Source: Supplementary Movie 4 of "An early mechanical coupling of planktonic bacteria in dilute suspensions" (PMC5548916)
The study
The authors use optical tweezers to hold and move single bacteria in dilute liquid cultures of several species, and examine the mechanical properties of the fluid around the cells.

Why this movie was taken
It is one of a set applying the same test to different species. This one shows Staphylococcus aureus grown in nutrient broth at 37 °C to the exponential phase (OD650 = 0.5), stored at 4 °C and filmed at room temperature. Sodium azide was added to samples to stop cell motility. One bacterium is held in an infrared laser trap and moved by hand in different directions; the trapping plane is at least 80 µm from the walls. Single panel, transmitted light, greyscale, no fluorescent marker. The white circle in the opening frame marks the initial position of the trap; it is absent from the last frame. The paper does not identify the large dark blur at lower right. Recorded at about 50 frames per second; no clock is printed and playback speed is not stated. Scale bar 15 µm.

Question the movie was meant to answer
When one trapped bacterium is moved, what do the other bacteria do, and does this depend on their distance from it?

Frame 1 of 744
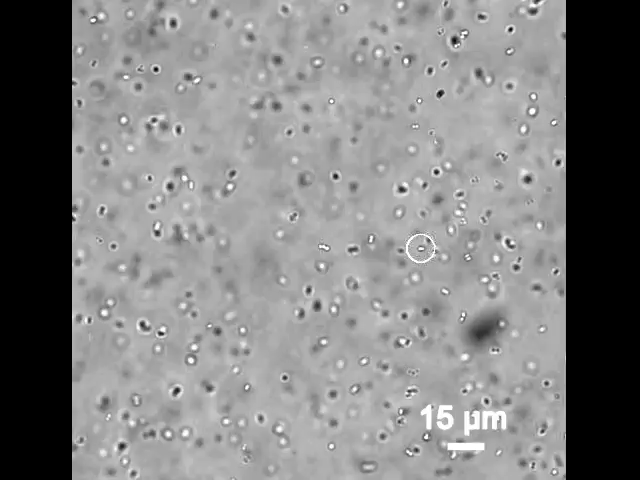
Staphylococcus aureus cells hang in broth as single cocci, pairs and small groups. The doublets fit a population taken in exponential growth, because staphylococcal daughters often stay joined by shared wall after the septum forms, and later divisions in changing planes build clusters. The species has no flagella, and azide blocks respiration, so these cells should not swim. Left alone, they should only jiggle by Brownian motion, drift and slowly sink. Whether a cell looks bright or dark mainly reflects its depth relative to focus, so this is a three-dimensional suspension.

The laser holds one small, apparently paired cell inside the circle, and the experiment will use it as a handle on the surrounding fluid. In a simple fluid, a moved cell drags its neighbours weakly, and less with distance. If secreted or released polymers such as polysaccharide, DNA or protein link the cells, distant ones could be pulled along too, perhaps unevenly. No such material is visible here, but thin strands would give too little contrast to show.

At this starting point most cells stand several micrometres apart, without visible contact, though some sit in loose groups. The large dark blur some 40 µm from the trap is almost certainly dirt in the optics rather than an aggregate, since it sits at the same place in the companion Escherichia coli movie. One frame cannot reveal motion or coupling.

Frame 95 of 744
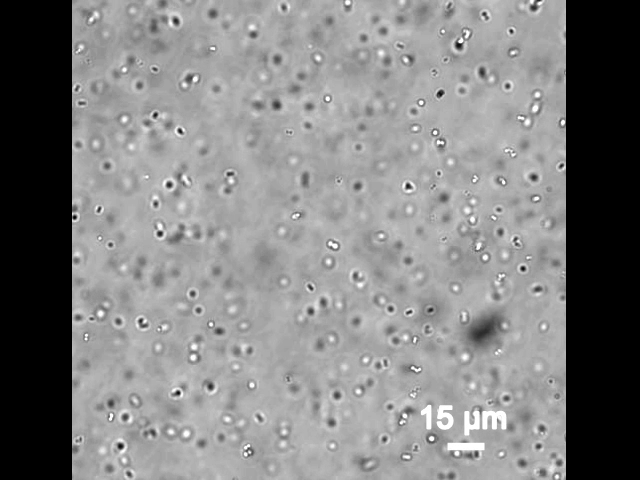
The trap has started to sweep its load, and the surrounding cells respond collectively. The opening stretch is a held still, so the cells' earlier immobility says nothing about them. When motion resumes at frame 85, the trapped cell is already about 20 µm from its starting place, heading away from the dark blur's side. It turns near frame 87 and by frame 95 has crossed about 58 µm along a straight line to the other end, where it appears as a small bright group, so it has probably met other cells on the way.

During this stroke, cells 9–25 µm beside the path are carried 3–6 µm the same way, those at 25–35 µm about 2.5 µm, those at 35–50 µm about 1.5 µm, and most beyond 50 µm less than 1 µm. A moving stage would shift all cells alike, so this decline points to the load as the source. Brownian motion should scatter cells in all directions, although it probably explains the changed tilt of many doublets.

By my estimate, one doublet in plain broth would drag cells at 10–20 µm by only about 1.5–2.5 µm. Polymer links between cells are therefore plausible, but a load of several cells would also drag more fluid.

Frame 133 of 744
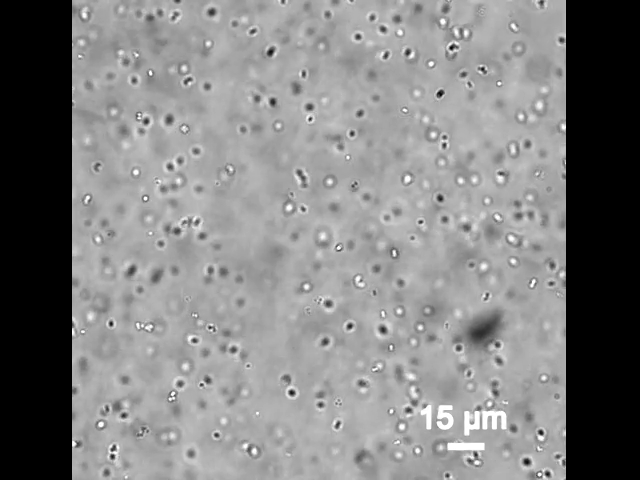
The cells now reverse again and again with the load, as expected if one moving source pulls them. The trap makes five strokes of about 57 µm along the same line, turning near frames 103, 111, 118 and 126 and ending by 133. Cells in the middle of the field first move about 2–4 µm away from the dark blur's side, then swing back, and so on, while cells on the opposite flank shift only about 1 µm.

The response weakens as the load shrinks. Near frame 99 the load sheds several cells, and from 101 to at least 127 the trap carries what looks like a single coccus. Cells within 15 µm then follow by about 1.5–4 µm per stroke, those at 15–35 µm by about 1–2.5 µm, and those beyond 50 µm hardly at all.

For one coccus I estimate viscous drag of about 2 µm at 10 µm and 1 µm at 20–30 µm, so the swings range from about equal to drag to about twice it. They reverse within about two frames of the load. That leaves soft polymer links possible, but they are not needed for the smallest responses. Many cells also change focus, showing axial movement or refocusing.

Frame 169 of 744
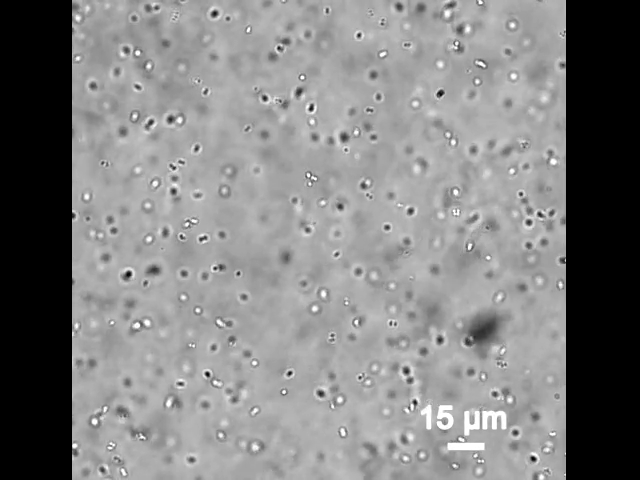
The trapped load keeps shuttling, and its neighbours follow it. A bright coccus or doublet makes strokes of about 57 µm along one line, each lasting 7–8 frames, turning near frames 141, 148, 155 and 163. No free, non-motile coccus could move so far and so repeatedly.

With each reversal the surrounding cells swing the same way. On the last stroke, from 163 to 169, cells 9–15 µm beside the path move about 5 µm, those at 15–25 µm about 3 µm, those at 25–35 µm about 2.5 µm and those at 35–50 µm about 2 µm. Cells on the opposite flank, beyond the far end of the path, shift only about 1 µm, so the pull fades with distance.

Viscous drag gives the same directions and a similar decline, but I would estimate only about 2–3% coupling at 20 µm, against roughly 5–6% here. That favours polymer links without proving them; no lag or recoil can be resolved.

Many cells across the field, including those barely shifting sideways, pass from dark blur to sharp or bright. That suggests a shared axial drift, sinking or refocusing rather than the trap's pull.

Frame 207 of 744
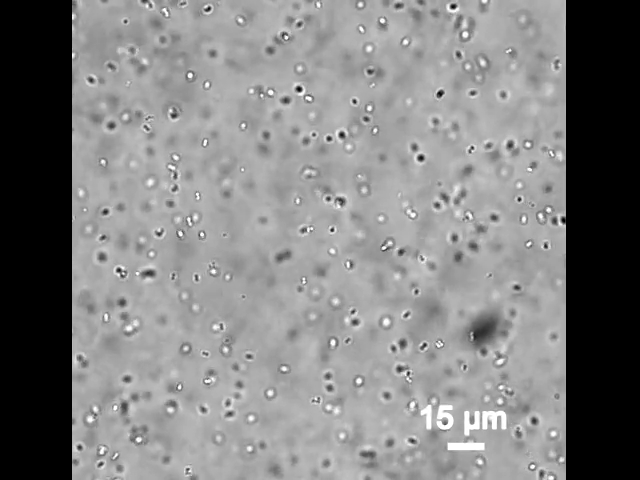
The cells keep following the load, which now changes size at its turning points. The trap sweeps about 55 µm away from the dark blur's side, turning near frame 178, returns as far by 185, lingers near that end until about 199, then runs back 38 µm or more. At the first turn the load sheds cells and continues as a single coccus. Between frames 187 and 193 this coccus makes a brief partial excursion and rejoins cells at the far end, and the trap leaves with a body of at least two or three cocci. The laser can hold extra cells, but sticky surfaces could also join them.

On the first two strokes, cells within 15 µm follow by about 3–5 µm, those at 15–25 µm by nearly 3 µm and those at 25–35 µm by 2–3 µm; cells on the opposite flank barely move.

Fluid drag from one coccus or doublet should also fade with distance, but I would expect about 2 µm at 10 µm and under 1 µm at 30 µm. The excess supports soft polymer links, although none is visible. While the load lingers, neighbours change place by only about 1 µm or less and do not spring back, so elastic recoil is not evident.

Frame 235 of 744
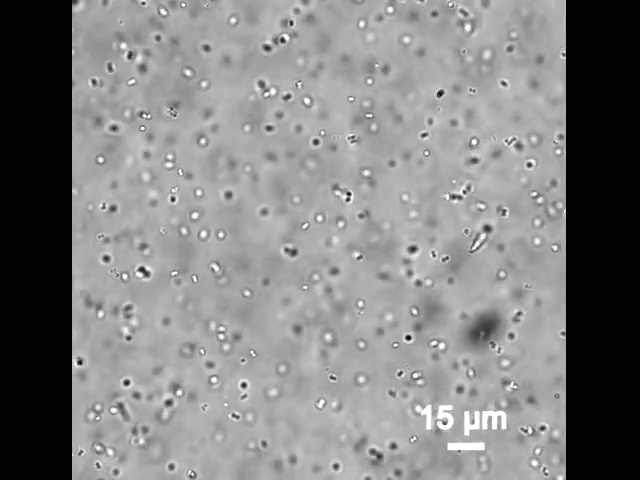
The trapped load pulls its surroundings along on another long stroke. It finishes its run away from the dark blur's side, turns near frame 213, and sweeps back about 58 µm along the same line by 231, then slows to a turn. Three cells within about 8 µm of this path barely shift before the turn, then follow the return by 5–7 µm. A cluster about 19 µm to one side moves roughly 3 µm, and a doublet about 30 µm to the other side 3–4 µm. A dark doublet some 20 µm behind the turning point is also drawn along by 2–3 µm, while shifts on the far flank are small and mixed.

The shallow fall-off fits soft polymer links better than fluid drag from one small doublet, although drag also pulls cells behind it.

At the end, the load passes into a loose group of cells and becomes a tilted, beaded streak about 15 µm long. The trap is almost stationary at this turn, so the streak is not a blur of fast motion but probably a string of cells drawn in by the laser or by sticky contacts. A larger load would drag more fluid, so later coupling needs cautious comparison.

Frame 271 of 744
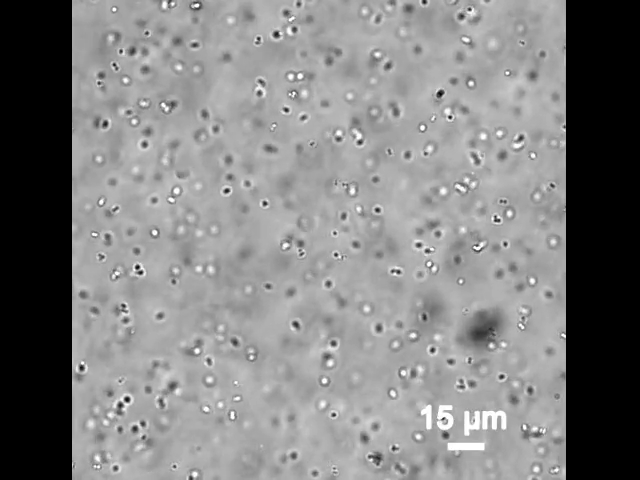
The trap now carries several cells and makes another round trip. The tilted streak keeps its shape and angle while travelling, as a dragged string of cells should, and shortens from about 15 µm. By the turning point it is a compact, bent body about 6 µm long, too big for one doublet.

The load runs about 58 µm away from the dark blur's side by frame 252, then returns equally far. A pair some 10 µm beside the path follows by about 3 µm, then 8 µm back; clusters 20–23 µm away move about 4–5 µm, then 5–6 µm. A cluster on the opposite flank also appears to shift by 2–4 µm.

A bigger load drags more fluid, so these larger responses are weaker evidence for polymer links. More telling, in simple viscous flow retracing the path should cancel the displacement, yet several neighbours overshoot. Stretched links could do that, but so could a changed load shape or depth. Background flow also contributes: cells on the two sides of the field drift steadily apart by 1–2 µm every 50 frames.

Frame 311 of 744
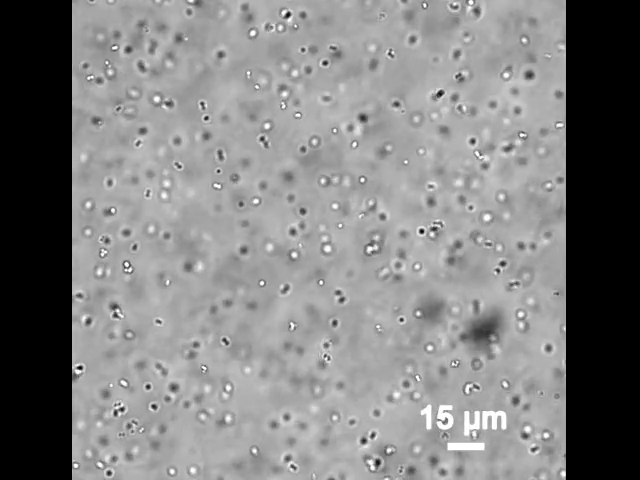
The load makes one long stroke and begins to return, but then slips out of the trap, and its neighbours stop with it. The string of cells runs about 59 µm away from the dark blur's side by frame 290 and comes back about 15 µm by 297. It then stays where it is while its bent outline loosens and blurs into a clump. The trap has probably gone on without it: soon afterwards a coccus or doublet ahead on the same line moves about 12 µm toward the dark blur's side and out of focus, perhaps briefly caught or pushed.

On the long stroke, cells within 15 µm follow by about 6 µm, those at 15–25 µm by about 4 µm and those at 25–35 µm by 3–4 µm. On the short return the nearest cells recover 2–5 µm and those at 15–35 µm about 1 µm.

The loss offers a test: a viscous fluid should halt at once, whereas stretched elastic links should pull neighbours backward. The cells stop within about two frames of frame 297, and most then shift by 1 µm or less, without moving back. That fits viscous drag or a strongly damped, liquid-like matrix better than springy links. It also shows that the held load, not the laser or the stage, moves the cells.

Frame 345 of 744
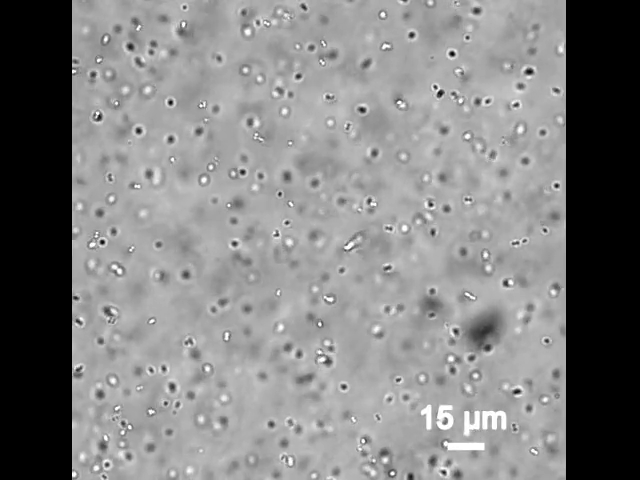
The trap now appears to drag a new doublet, and this smaller handle still moves its neighbours. The doublet appears among blurred cells on the dark blur's side, near the far end of the usual path. After about frame 320 it sweeps about 50 µm away from that side, while the abandoned clump is still where it was lost.

Nearby cells hold almost still until this stroke, then follow it: two cocci about 8 µm beside the path by 5 µm, a small cluster and a coccus 15–20 µm away by 3–4 µm, and a cell about 33 µm away by 2 µm. I estimate viscous drag at half these shifts or less, so soft polymer links remain plausible, unless hidden cells enlarge the load.

The abandoned clump, out of focus ahead of the doublet, seems to shift the same way before contact, which fluid pushing could also do. The doublet then runs into the clump's position, where the clump is no longer seen separately, and ends as a long streak with a faint tail, so it has probably gathered those cells again. Many cells also change focus, consistent with axial drift or refocusing.

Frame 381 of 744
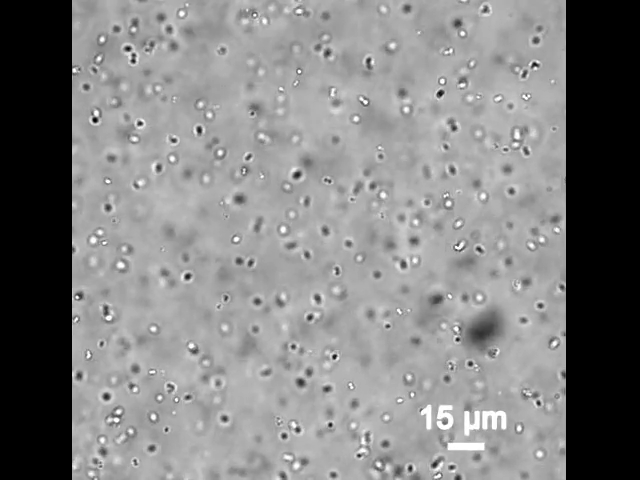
The trap now probably carries several cells again, and neighbours on both sides of its path follow the return. The load edges about 6 µm further from the dark body's side, turns near frame 351, then runs back about 50 µm, slowly at first and fastest mid-stroke. It stays elongated and ends bent, about 5 µm long, supporting my suggestion that it gathered cells.

A doublet about 9 µm beside the path appears to move 8–10 µm, but distance does not fully rank the others. Cells at 22–26 µm follow by about 3–5 µm, and one at roughly 34 µm by about 5 µm, while cells on the far flank barely join. Unevenly distributed polymer links could produce this, although unknown depth and background drift blur the comparison.

A load this size could, by my estimate, drag fluid about 2–3 µm at 25 µm, so viscous flow may explain half or more of the response. No lag is resolved.

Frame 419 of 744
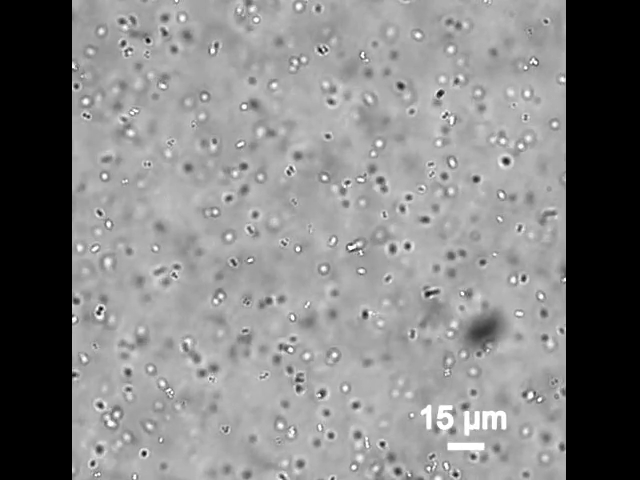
The neighbours again follow the trapped load through a turn. It still looks like several cells: an elongated body that edges about 8 µm toward the dark body's side, pauses or turns, then sweeps roughly 50 µm back, fastest mid-stroke. A doublet about 6 µm beside the path is probably swept along some 15 µm and ends almost touching the load, perhaps captured.

Two cells about 10 µm to the side follow by 5 and 7 µm, one at 13 µm by 6 µm, a doublet at 22 µm by 4–5 µm, and another just over 30 µm away by about 3 µm. Even far-flank cells shift about 2 µm, more than before, though drift may contribute.

For a load this size, I estimate that fluid drag alone gives about 5 µm at 10 µm and 2–3 µm at 22–30 µm. Polymer links therefore remain possible, but this stroke adds little evidence for them. Focus changes continue across the field.

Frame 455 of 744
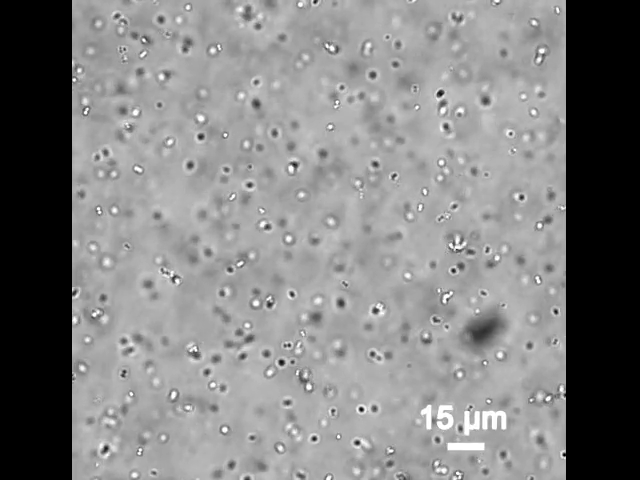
The trapped load makes another stroke toward the dark body's side, and cells on both sides of its path follow. It first edges about 7 µm the other way, turns between frames 425 and 431, then runs back about 47 µm, starting slowly and still moving fast at the end.

Three single cells 7–9 µm beside the path, nearly still through the turn, are carried about 8, 9 and 12 µm. Cells at 18, 23 and 26 µm follow by roughly 3–5 µm, while those on the far flank shift little.

The nearest cells keep advancing after the load has passed, one even when it is about 27 µm behind. Stretching polymer links could tow them, but a viscous wake also decays slowly. By my earlier drag estimate of 5 µm at 10 µm, the closest responses are high, which mildly favours links.

The load ends as a fan of bright prongs, so it has probably reoriented or collected cells, making its drag uncertain.

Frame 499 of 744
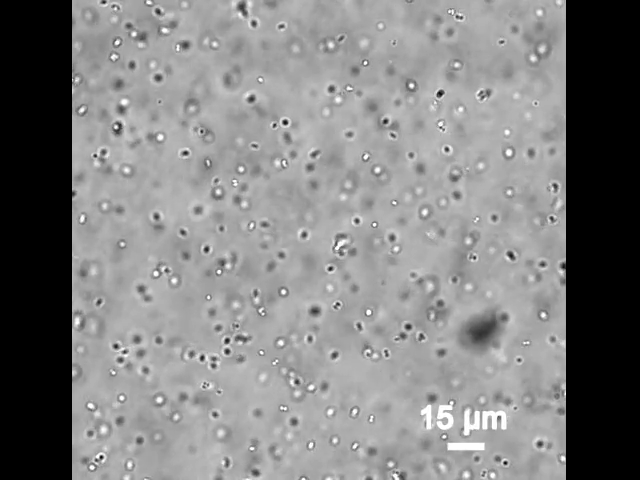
The load pulls cells on both sides into another reversal, strongest in the middle of the field and weaker toward the far flank. It first goes about 10 µm further toward the dark blur's side, turns between frames 462 and 477, then sweeps about 60 µm back, fastest mid-stroke and slowing at the end. It stays an irregular clump several cells across, so its drag is large.

A dark coccus about 25 µm beside the path is the clearest follower: it moves 2–3 µm with the first phase, then about 4 µm back. Another 20 µm to the side follows the return by about 3 µm, and most cells within 25 µm by about 5 µm. Two cells still over 40 µm ahead shift 4–6 µm. Cells on the far flank typically shift 2–3 µm, of which steady background drift should explain under 1 µm.

Viscous flow could account for much of this response, because drag reaches about twice as far ahead of a load as beside it. The larger distant shifts would also fit uneven polymer links, but one begins around the turn and proceeds steadily, and some cells also drift several micrometres sideways, so background flow may contribute.

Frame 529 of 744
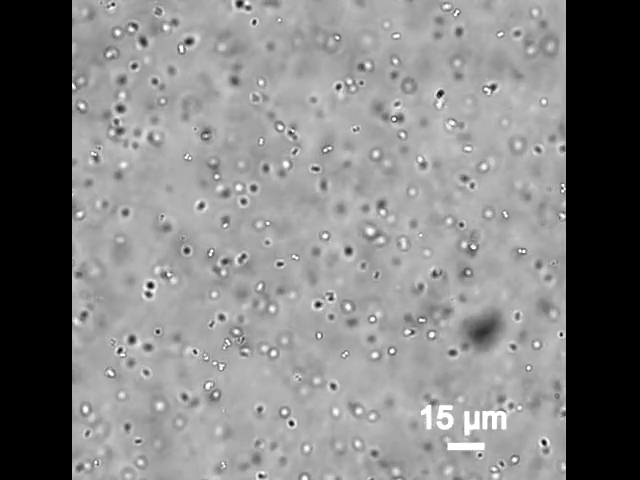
The trapped load turns back toward the dark blur's side, pauses, then breaks up, and neighbours stop and start with it. It creeps about 5–7 µm by frame 513 and holds its place to about 521, resolving into at least four cocci, which briefly line up as a chain. From 523 a group of two or three cocci leaves with the trap and runs about 53 µm toward the dark blur's side by 529. The rest stay behind and blur. The trap is therefore now moving much faster with a smaller load: the stroke takes about six frames, against roughly 30 for the previous one.

During the pause, cells at every distance typically shift by less than about 0.5 µm and do not spring back, so slow elastic recoil is not evident. With the fast stroke, cells within 9 µm move about 7–8 µm, those at 9–15 µm nearly 6 µm, those at 15–25 µm about 5 µm, those at 25–35 µm about 3 µm and far-flank cells about 2 µm.

For three cocci I would estimate drag of about 3 µm at 12 µm and under 2 µm at 20 µm. The excess favours polymer links that transmit fast pulls, although the loosened cells and unseen ones above or below focus may add to the drag.

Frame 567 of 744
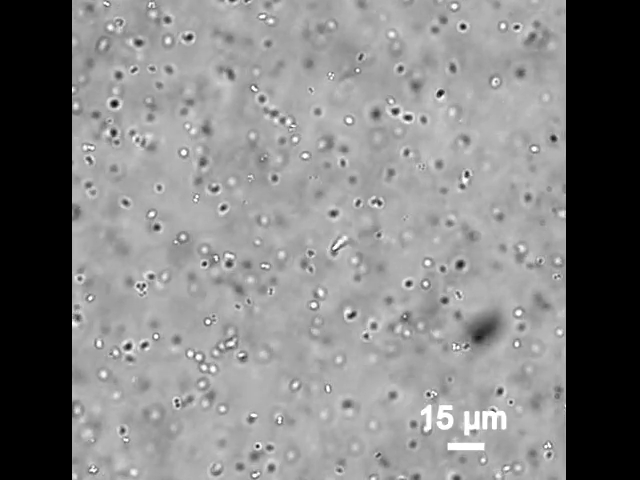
The trap drives its small load in fast strokes, and neighbours on both sides swing with every one. The group of two or three cocci shuttles about 57 µm along the same line, turning near frames 530, 537, 545, 552 and 560 and ending near 567. Each stroke lasts 7–8 frames, against 30 or more before. The load looks like a doublet or small group for most of this time, then lengthens into a tilted streak about 9 µm long by 565–567, so it has probably gathered cells again.

On an early stroke, from 531 to 537, cells within 9 µm follow by about 5 µm, those at 15–25 µm by 2.5 µm and those at 25–35 µm by 2 µm. On the last two, a dark group about 17 µm to one side swings 3 µm, then 4–5 µm back; a cluster 18 µm to the other side moves similarly, a coccus at 26 µm about 2–3 µm, one at 50 µm roughly 1.5 µm, and far-flank cells little.

Cells therefore still follow, less with distance, and reverse without resolvable lag even at this pace. I estimate drag of less than 2 µm at 17 µm for a doublet, but 3–4 µm for several cells, so polymer links remain possible but unproven.

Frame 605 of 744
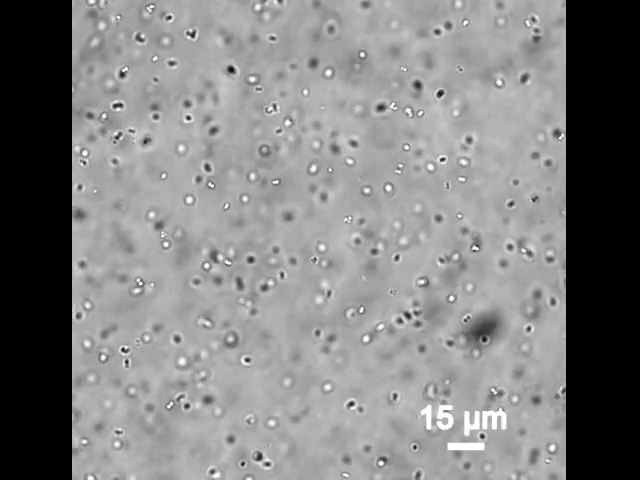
The trap keeps driving its load back and forth, and cells on both sides of the path echo the strokes. The load turns near frame 574 at the dark blur's side, near 582 at the other end, near 590 and near 597, and is back at the dark blur's side by 605, covering about 57 µm each time. It is a tilted group of several cells at 591–593, but by 597 it has left a trail of cells behind, and only a small group, about two or three cocci, makes the last run.

On the first run, cells within 15 µm of the path follow by about 6 µm, those at 15–25 µm by nearly 4 µm and those at 25–35 µm by nearly 3 µm; they then swing back. On the last run the same distances give about 3.5–5, 2 and under 2 µm. Far-flank cells shift about 1 µm.

The smaller response follows the loss of cells, although stroke length and pace are unchanged, so the size of the load matters. These quicker strokes also give swings like earlier, slower ones. Viscous flow should depend on path rather than speed, whereas relaxing polymer links might transmit fast pulls better. Drag from a multicellular load could therefore suffice here; links remain unproven.

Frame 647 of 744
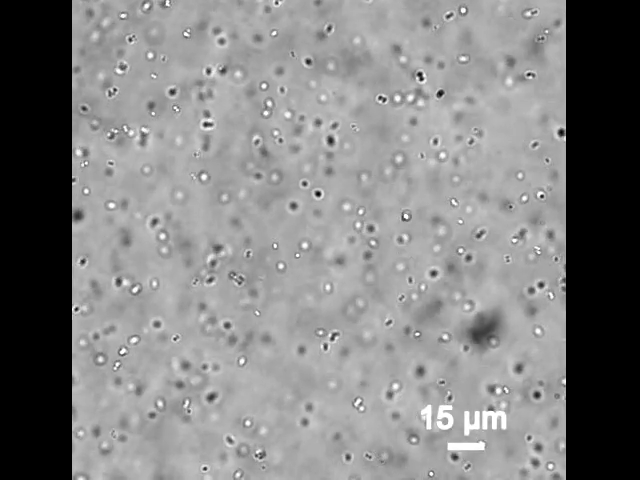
The trap turns its path by a right angle, and the neighbours turn with it. From frame 605 the load, a compact clump of two or three cells, runs back to the middle of its old line, heads to the dark blur's level by about 612, some 27 µm to one side of the blur, and then shuttles across the old line. It sweeps about 55 µm to the opposite end by 619, returns by 627, goes out by 634, returns by 642, and is most of the way out again at 647.

Cells that had been swinging along the old line now swing along the new one, in step with the load. Those 9–15 µm beside the new path follow by about 4.5 µm per stroke, those at 15–25 µm by 3–4 µm and those at 25–35 µm by about 2 µm. A coccus near the dark blur shifts 2–3 µm on the first cycle, and a row of cells well beyond the path's opposite end swings about 1–3 µm each time.

The change of direction is strong evidence that the load drives the cells, because a drift or a fixed flow would not rotate with it. Drag reaches roughly twice as far ahead of a load as beside it, so the row does not require polymer links, and the cells follow without resolvable lag.

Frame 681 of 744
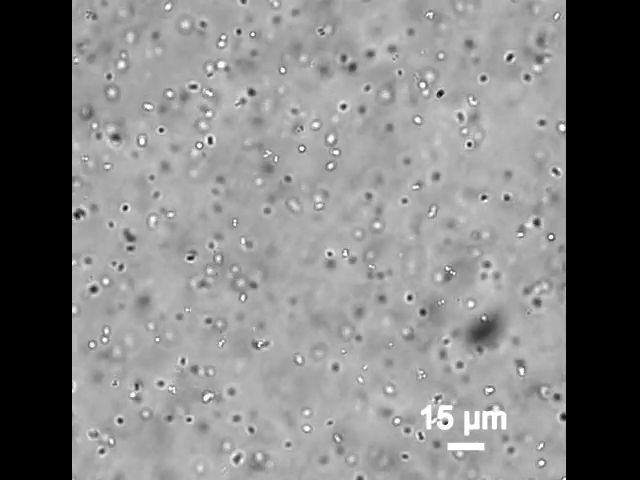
The neighbours follow another round trip along the new path, then stand still when the load is lost. The load, a bent clump and then a streak of several cells, turns near frame 650 at the far end, reaches the dark blur's level by 657 and runs back about 57 µm by 665. On that run, cells 9–15 µm aside follow by about 6 µm, those at 15–25 µm by nearly 5 µm, those at 25–35 µm by 3.5 µm and those at 35–50 µm by about 2.5 µm.

The load starts back, but after roughly 28 µm, at about 669, the clump stops near the middle of the path and blurs in place. Nearby cells, moving about 1 µm in two frames just before, stop within about two frames and then shift by well under 1 µm on average until 677, with no springing back. Viscous drag, or a matrix too damped to recoil, fits this better than stretched elastic links. The trap probably sweeps on empty, and the cells do not respond to it.

Between 679 and 681 many cells switch between dark and bright while keeping their sideways positions. If playback preserves recording speed, this takes under 0.1 s, too fast for cocci to sink, so refocusing is likelier.

